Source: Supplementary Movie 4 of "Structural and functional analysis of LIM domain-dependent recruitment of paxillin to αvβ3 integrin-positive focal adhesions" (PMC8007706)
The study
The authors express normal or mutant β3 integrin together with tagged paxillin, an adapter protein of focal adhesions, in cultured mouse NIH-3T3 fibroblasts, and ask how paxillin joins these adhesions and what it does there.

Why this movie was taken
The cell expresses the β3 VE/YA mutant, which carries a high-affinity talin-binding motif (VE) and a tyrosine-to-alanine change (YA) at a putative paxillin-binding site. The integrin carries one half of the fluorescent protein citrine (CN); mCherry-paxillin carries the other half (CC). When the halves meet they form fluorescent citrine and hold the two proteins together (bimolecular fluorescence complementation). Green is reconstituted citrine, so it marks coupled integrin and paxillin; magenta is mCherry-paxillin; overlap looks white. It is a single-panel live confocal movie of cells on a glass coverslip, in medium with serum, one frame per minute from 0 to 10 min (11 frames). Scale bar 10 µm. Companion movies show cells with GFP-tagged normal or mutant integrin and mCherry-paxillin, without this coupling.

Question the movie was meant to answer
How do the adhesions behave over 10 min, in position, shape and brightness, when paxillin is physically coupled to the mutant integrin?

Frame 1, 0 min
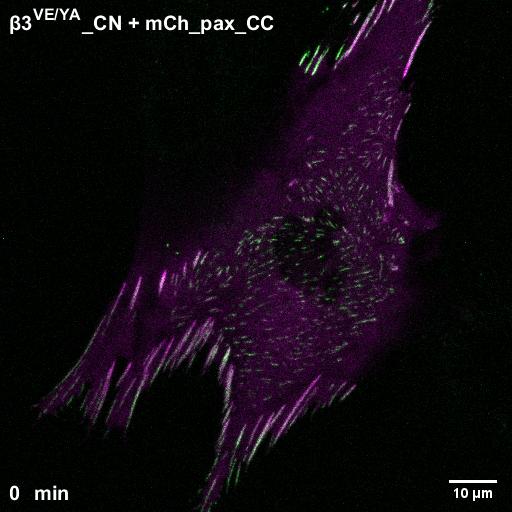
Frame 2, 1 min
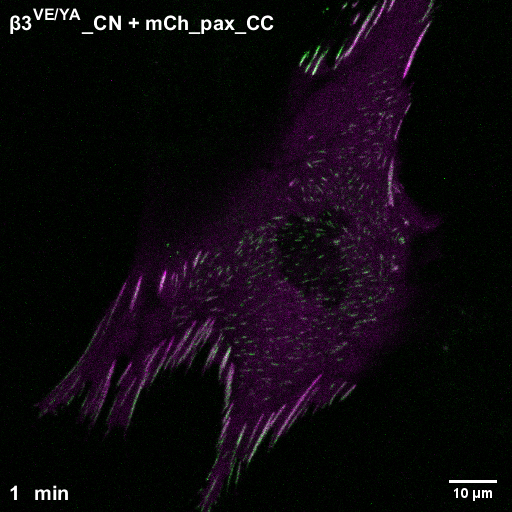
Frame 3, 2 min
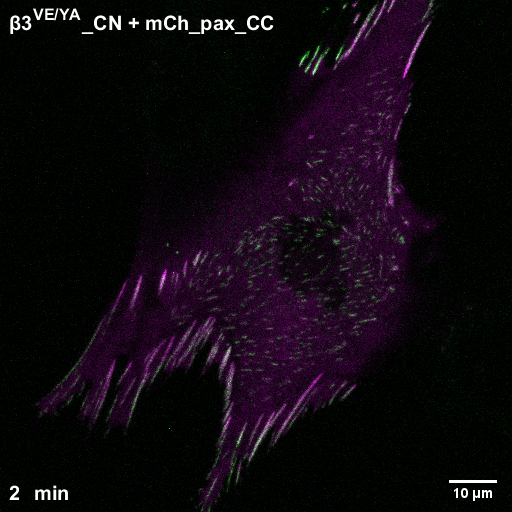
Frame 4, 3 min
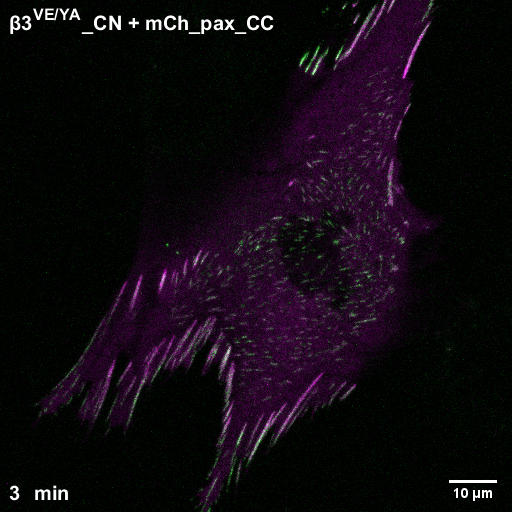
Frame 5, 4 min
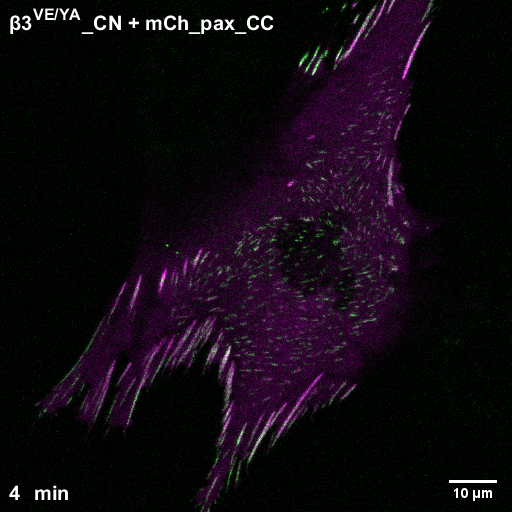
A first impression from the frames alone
A dense field of short adhesions persists for ten minutes without maturing or dissolving. Seen: hundreds of short citrine-marked contacts keep position and angle, and about 94% of initial sites still carry citrine at 10 min (notes; roughly half expected by chance). They neither lengthen nor merge. Known: small adhesions usually turn over or grow under tension. Inference: forced paxillin coupling together with high talin affinity may separate adhesion lifetime from adhesion growth, giving stable contacts arrested at small size. In the companion uncoupled VE/YA cell the adhesions are more mobile, but there is only one cell per condition.

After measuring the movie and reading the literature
Short cell-centre adhesions stay put for ten minutes
In one cell with paxillin locked onto a mutant integrin, most of the tiny adhesions under the cell's centre keep their place and length for ten minutes, which fits the halt to adhesion sliding that the paper already reports and does not show adhesions arrested at a small size.

One coupled cell, filmed for ten minutes, cannot show that adhesion lifetime has been separated from adhesion growth: no adhesion was followed from birth, and no second coupled cell is available. What follows is limited to that cell and three uncoupled companions.

Under its centre, including beneath the nucleus, lies a field of short adhesions carrying citrine, the mark of integrin joined to paxillin. Their persistence is real. At 10 min, 56% of 160 starting sites are re-detected at the same place and angle, and 78% of the brightest third, against 9% for displaced sites. By signal strength, 4.8% of 125 sites are lost at the end against 45% by chance, and 0.8% vanish and return. Matched adhesions do not change length on average (median change 0.00 µm), though the measurement can detect growth. None of 18 end-to-end pairs became bridged, although one gap partly filled. Noise and focus changes are substantial.

The uncoupled cells keep only 15-23% of fixed sites. Much of that contrast is movement: tracked bright adhesions moved 0.9-1.2 µm in the uncoupled cells against 0.29 µm in the coupled one. When adhesions of similar signal-to-noise are compared, the brightest survive in 29 of 32 cases with coupling and 23 of 23 in the wild-type cell, so there is no gain over wild type there. Survival is lower in VE (69 of 94) and VE/YA (41 of 73); true lifetime or tracks broken by fast sliding could explain this.

Stopping the sliding is the authors' own result. They cite this movie, report flow falling from 0.42 to 0.13 µm/min with two controls that still slide, and repeat it with paxillin variants and a second coupling chemistry. Coupled adhesions also survive isolation. In what I read they do not describe the central field, its survival or its length over time.

Arrest at small size is not supported. Central adhesions fail to lengthen significantly in all four cells, wild-type central adhesions are similarly short in the paxillin channel (1.56 against 1.46 µm), and the coupled cell still has long peripheral adhesions. Many NIH 3T3 adhesions outlive ten minutes with a stable phase, and growth and lifetime have been separated before. Citrine complementation, expected to be effectively irreversible, may favour long-lived contacts.

I conclude that the observation stands for this cell, that halted sliding is the likely explanation by inference from the paper's controls, and that the proposed mechanism is untested.

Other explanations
1. Longer lifetime separated from growth, arrest at small size (first reader). For: survival above VE and VE/YA at matched signal; central length about 1.2 µm against 2.1 (VE) and 2.7 µm (VE/YA), one cell each. Against: brightest WT adhesions survive as well (23 of 23 against 29 of 32); WT central adhesions are also short (1.67 µm green; paxillin channel 1.56 against 1.46 µm); no central group lengthens significantly in any of 4 cells; the coupled cell has long peripheral adhesions of 2.2-2.8 µm; no births watched. About 10%.
2. Reporter bias: complemented citrine is expected to be effectively irreversible (established knowledge) and marks only coupled integrin, favouring long-lived contacts. For: little diffuse citrine, unlike GFP-integrin. Against: mCherry-paxillin shows the same central stability (71% strict match, length change 0.00), although that paxillin carries the fragment too. A contributor (30-40%), not the whole.
3. Cell state: the VE/YA companion is retracting and reshaping, the coupled cell is not. Against: replicate flow data agree. About 10% as main cause; not testable with one cell each.
4. Chance overlap: excluded, 9% against 56-78%, 45% against 4.8% loss.
5. Dissolve and reform in place: not seen at 1-min sampling (0.8% of 125 sites); faster events and molecular exchange are untested.

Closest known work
PMC8007706 (source, opened) is nearest: same construct and movie, arrest of sliding quantified with controls. Left as new: only a description of the central field, its survival and constant length in one cell.
PMC9016114 (opened, passages): same authors' review, repeats the rescue of unstable, rapidly sliding adhesions; no coupled size or lifetime data in the passages read.
PMC3136503 (opened, passages): NIH 3T3 paxillin adhesions; most live under 10 min, many longer, with a stable phase between assembly and disassembly. No coupling.
PMC3726642 (opened, passages): U2OS; mature adhesions last about 55 min; growth rate and lifetime depend on different actin features, so growth and lifetime were separated before, by another route.
PMC4491829 (abstract only, not opened): adhesion area, tension and lifetime have a plastic relation.
PMC11374337 (abstract only, not opened): paxillin LIM3 binds β1 and β3 tails.

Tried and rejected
Lenient presence test on 3-frame averages: rejected as evidence, null 56-84% across the groups in both channels. Fixed-site matching as a lifetime measure: rejected because sliding counts as loss; replaced by tracking with a displaced null, then with matched signal-to-noise. Strict matching on averages blurs moving adhesions and penalises companions. Brightness change as biology: rejected, both channels and cytoplasm change together. Slightly longer late adhesions by eye: measured change zero. Full merging of the example pair by eye: a dip remains, and 0 of 18 pairs bridge. Higher lifetime than WT: not supported in the brightest class.

